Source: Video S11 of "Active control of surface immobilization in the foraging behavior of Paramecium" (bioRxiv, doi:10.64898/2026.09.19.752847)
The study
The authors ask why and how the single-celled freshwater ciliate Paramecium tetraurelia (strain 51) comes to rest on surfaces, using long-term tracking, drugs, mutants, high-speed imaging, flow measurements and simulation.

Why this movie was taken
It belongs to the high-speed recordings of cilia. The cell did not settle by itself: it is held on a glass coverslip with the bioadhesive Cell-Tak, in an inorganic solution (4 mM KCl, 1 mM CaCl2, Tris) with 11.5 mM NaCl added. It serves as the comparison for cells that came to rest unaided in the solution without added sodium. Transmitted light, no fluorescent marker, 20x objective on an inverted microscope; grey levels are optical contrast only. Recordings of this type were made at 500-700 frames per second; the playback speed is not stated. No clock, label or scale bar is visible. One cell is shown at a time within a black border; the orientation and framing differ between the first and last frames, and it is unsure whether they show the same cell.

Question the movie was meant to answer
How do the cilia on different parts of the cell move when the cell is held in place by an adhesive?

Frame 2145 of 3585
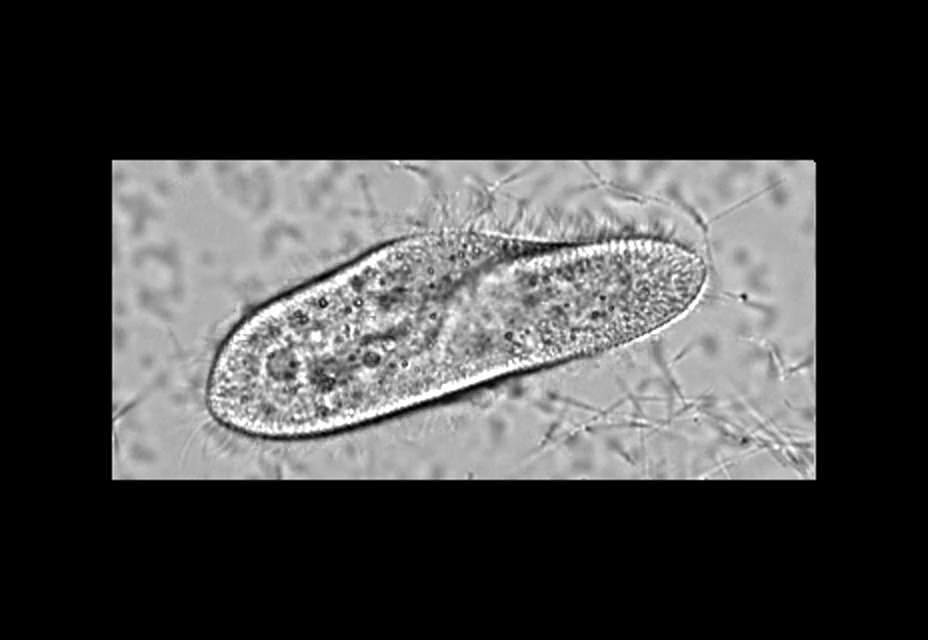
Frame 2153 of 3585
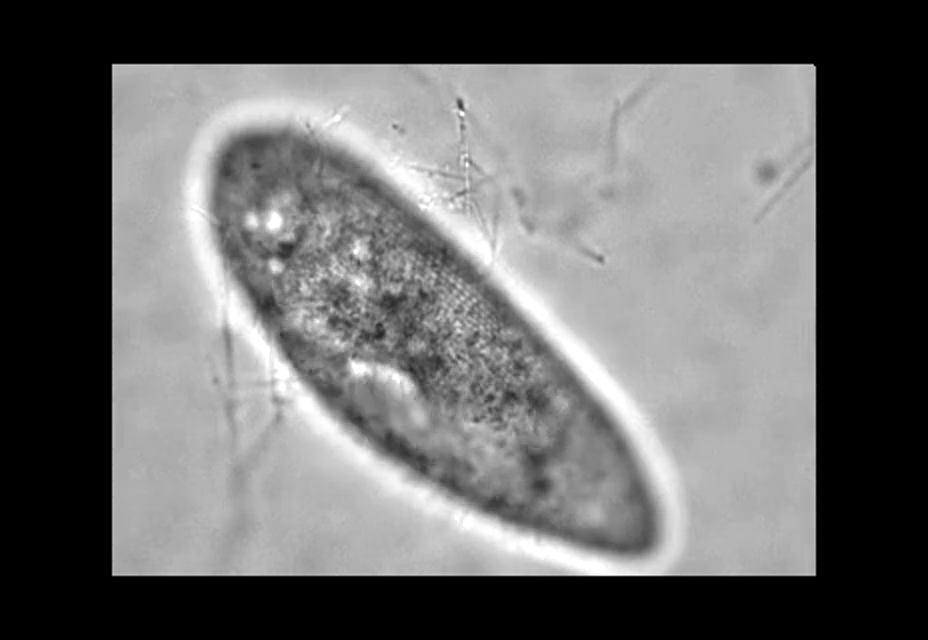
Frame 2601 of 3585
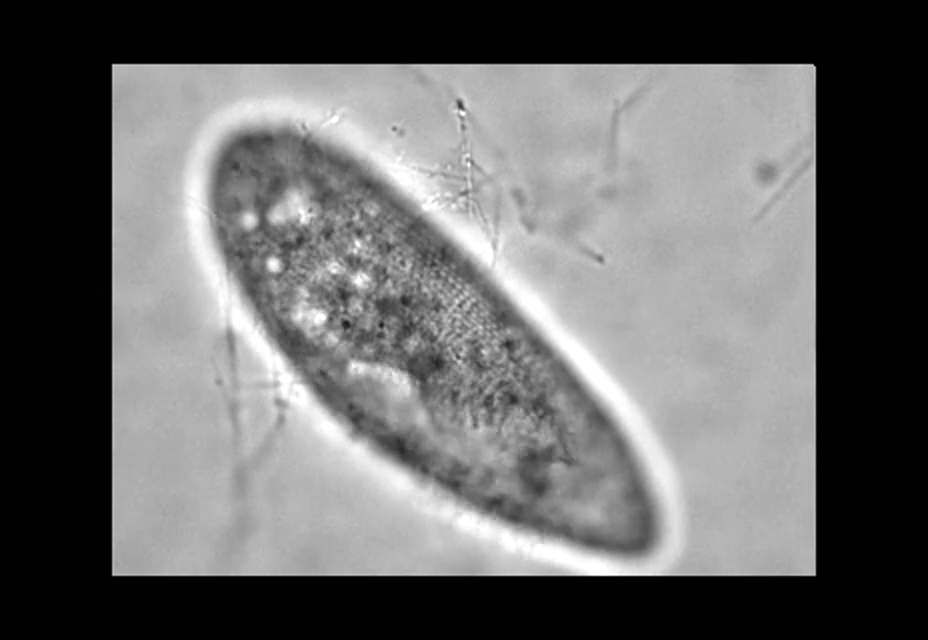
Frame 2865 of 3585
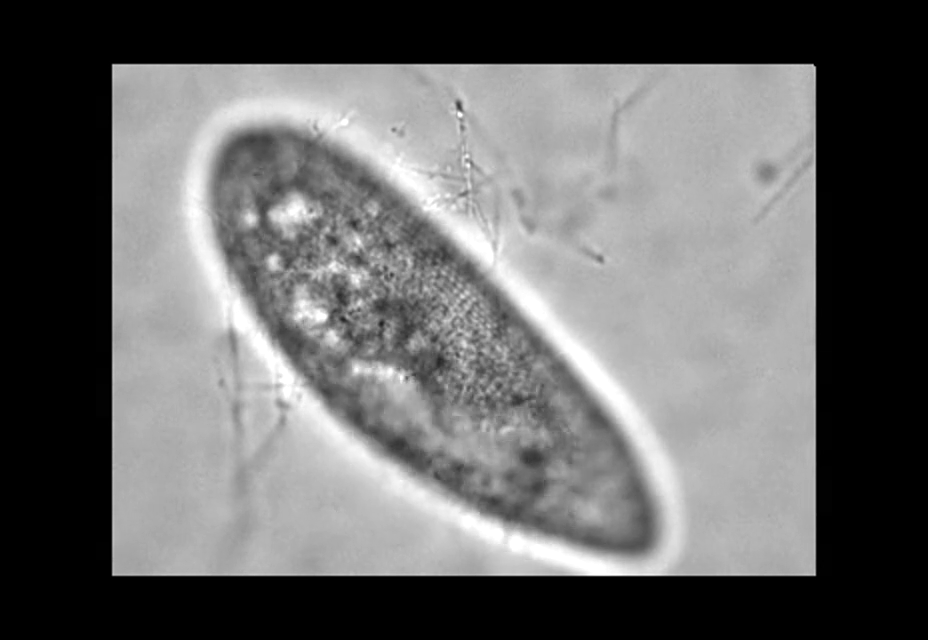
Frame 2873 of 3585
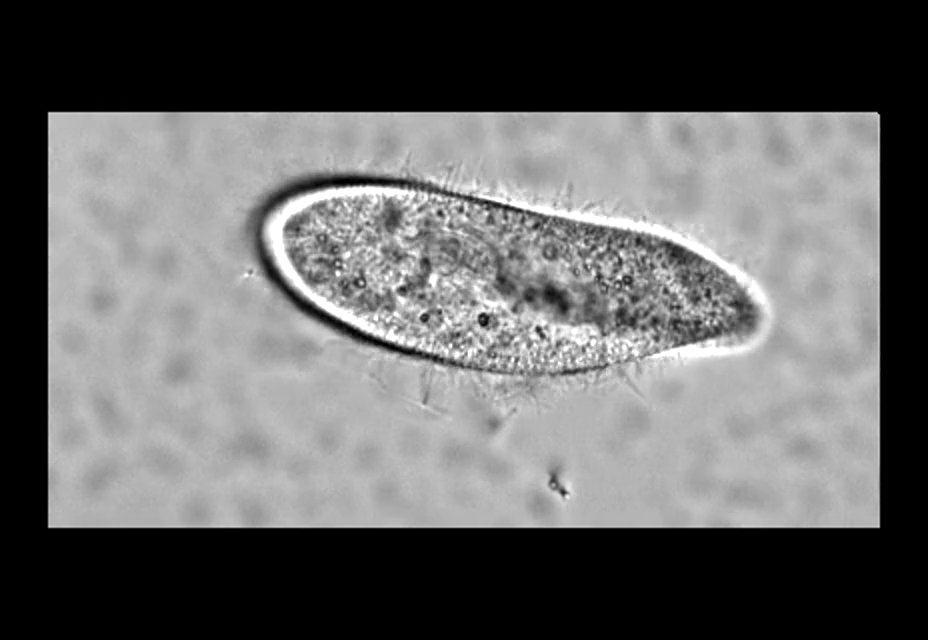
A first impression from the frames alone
Two ciliary clocks side by side: a slow metachronal wave next to a faster oral rhythm. According to the notes, bands pass toward the narrower pole once every 50-75 frames, while the recess rim flickers about every 19-24 frames. The rates therefore differ by at least about two-fold in the same cell, focal plane and bath, which cannot be explained by recording speed. Membrane voltage is shared across the cell, so such a difference implies local control, for example different cilia types, local calcium or mechanical load close to glued glass. Inference: glue or wall proximity may slow cilia in this strip while oral cilia in their cavity are spared. An optical alternative is that the rim darkens twice per stroke.

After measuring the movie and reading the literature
Mouth and groove cilia beat at different rates
In a glued Paramecium, cilia in the groove leading to the mouth and cilia near the mouth beat at different steady rates, as the authors already map; the apparent three-fold gap is probably distorted by the sparse frame sampling and does not show slowing by glue.

The test that would settle the numbers, a frequency map at full frame rate, could not be run: only every sixth file frame is available. The beat rates and the direction of the wave therefore cannot be read from this movie.

Paramecium feeds by driving water along a ciliated groove into a mouth cavity, while the rest of its surface carries swimming cilia. The first reader saw a slow wave in one strip of a glued cell beside a faster flicker at the recess rim, and proposed local control, perhaps slowing by glue.

The strip is the oral groove. Its travelling wave, 67-70 file frames per cycle, is strong: it beats shuffled and background controls, appears in both halves of the clip, and survives a whole-map threshold. At its mouth-side end a small patch repeats every 20 frames. This is weaker: it passes a test placed on that patch, but not the whole-map threshold, and is poor in the first half. It is not a low-order harmonic of the groove. The bright rim itself does not show it; the rim's weak 14.6-frame line may be the patch's second harmonic, so the reader's own optical alternative stands there.

Separate local rhythms appear in 7 of 9 cells: 3 of 5 glued and 4 of 4 unglued. The cell in question is not among the seven by that stricter test.

Folding is likely but not proven. In one of two cells with published spectra the order of regions is inverted; in the other it is kept, with a ratio of 1.52 against the published 1.42. No single frame rate fits all regions in the fourth or fifth glued cell.

The paper answers the question with full sampling: mouth near 76 Hz, groove near 46 Hz, dorsal near 24 Hz in five glued cells, and the same three groups in four unglued cells, with a map that appears to include this cell. Slowing by glue is not supported: groove frequency does not differ significantly and dorsal cilia are faster in the glued group, though sodium differs too. The difference between regions is seen; its cause was not tested here. That oral cilia differ from locomotor cilia was already recognised.

One small point remains: a zone of intermediate frequency at the groove-mouth junction, coloured in Fig. 7J and Fig. S3 but not discussed in the text I read. I found a matching line in two of five glued cells, one of them weakly. The deposited data, if they include the high-speed recordings, could settle this.

Verdict: the regional difference is real and already in the source paper; the apparent three-fold gap is probably a sampling artefact.

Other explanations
1. Glue or wall proximity slows the strip: about 5%. Against: the strip is the oral groove; unglued cells (4 of 4 in S10) also show local lines; groove 46 vs 52 Hz, p=0.11; dorsal cilia beat faster in glued cells. Not excluded: groove frequency is lower on average in glued cells, and sodium and state differ between groups.
2. The fast signal is a harmonic of the strip: neck, about 5%: folded harmonics of 0.0147 up to the fifth are 0.0294, 0.0441, 0.0588, 0.0735, none at 0.0495. The bright rim is different: its 0.0684 line may be the neck's second harmonic (0.0677), so the reader's "darkens twice per stroke" is about even odds there.
3. Noise or compression: under 1% for the groove, about 10% for the neck in this movie alone (a check misses it), less with Fig. S3.
4. The two-fold or larger gap is literal: about 5%. Paper: 76/46 = 1.65 on average; about 1.9 by eye for this cell, but for the mouth, not the neck (about 1.3).

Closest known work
Nearest: the source preprint (opened): same regional difference, fully sampled. Left as new: nothing established; only the unremarked intermediate patch.
PMC8208649 (opened): review; oral cilia have different properties from locomotor cilia (citing Jung 2014, Aubusson-Fleury 2015). Differs: no mouth/groove frequency map in the passages read.
PMC8964087 (opened): voltage and cAMP control beat frequency; no oral/somatic split in passages read.
PMC4588038 (opened): no match for the oral cilia terms searched.
Not opened, seen only in the reference list: Bell et al. 2015 (somatic and oral beat frequency, cell adhesion method, by title); Laan et al. 2026 preprint (heterogeneity in cilia patterning).

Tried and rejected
Frames between the kept ones (viewer returns the nearest kept frame). True Hz by unfolding against the paper's values (no consistent rate for S11 cells 4 and 5). Peak map with a 0.006 floor (slow drift dominates). Some second lines dropped as folded harmonics: 0.0465 in S10 cell 1, 0.0355 in S11 cell 3. Wave direction (ambiguous). Laan et al. by DOI (refused).

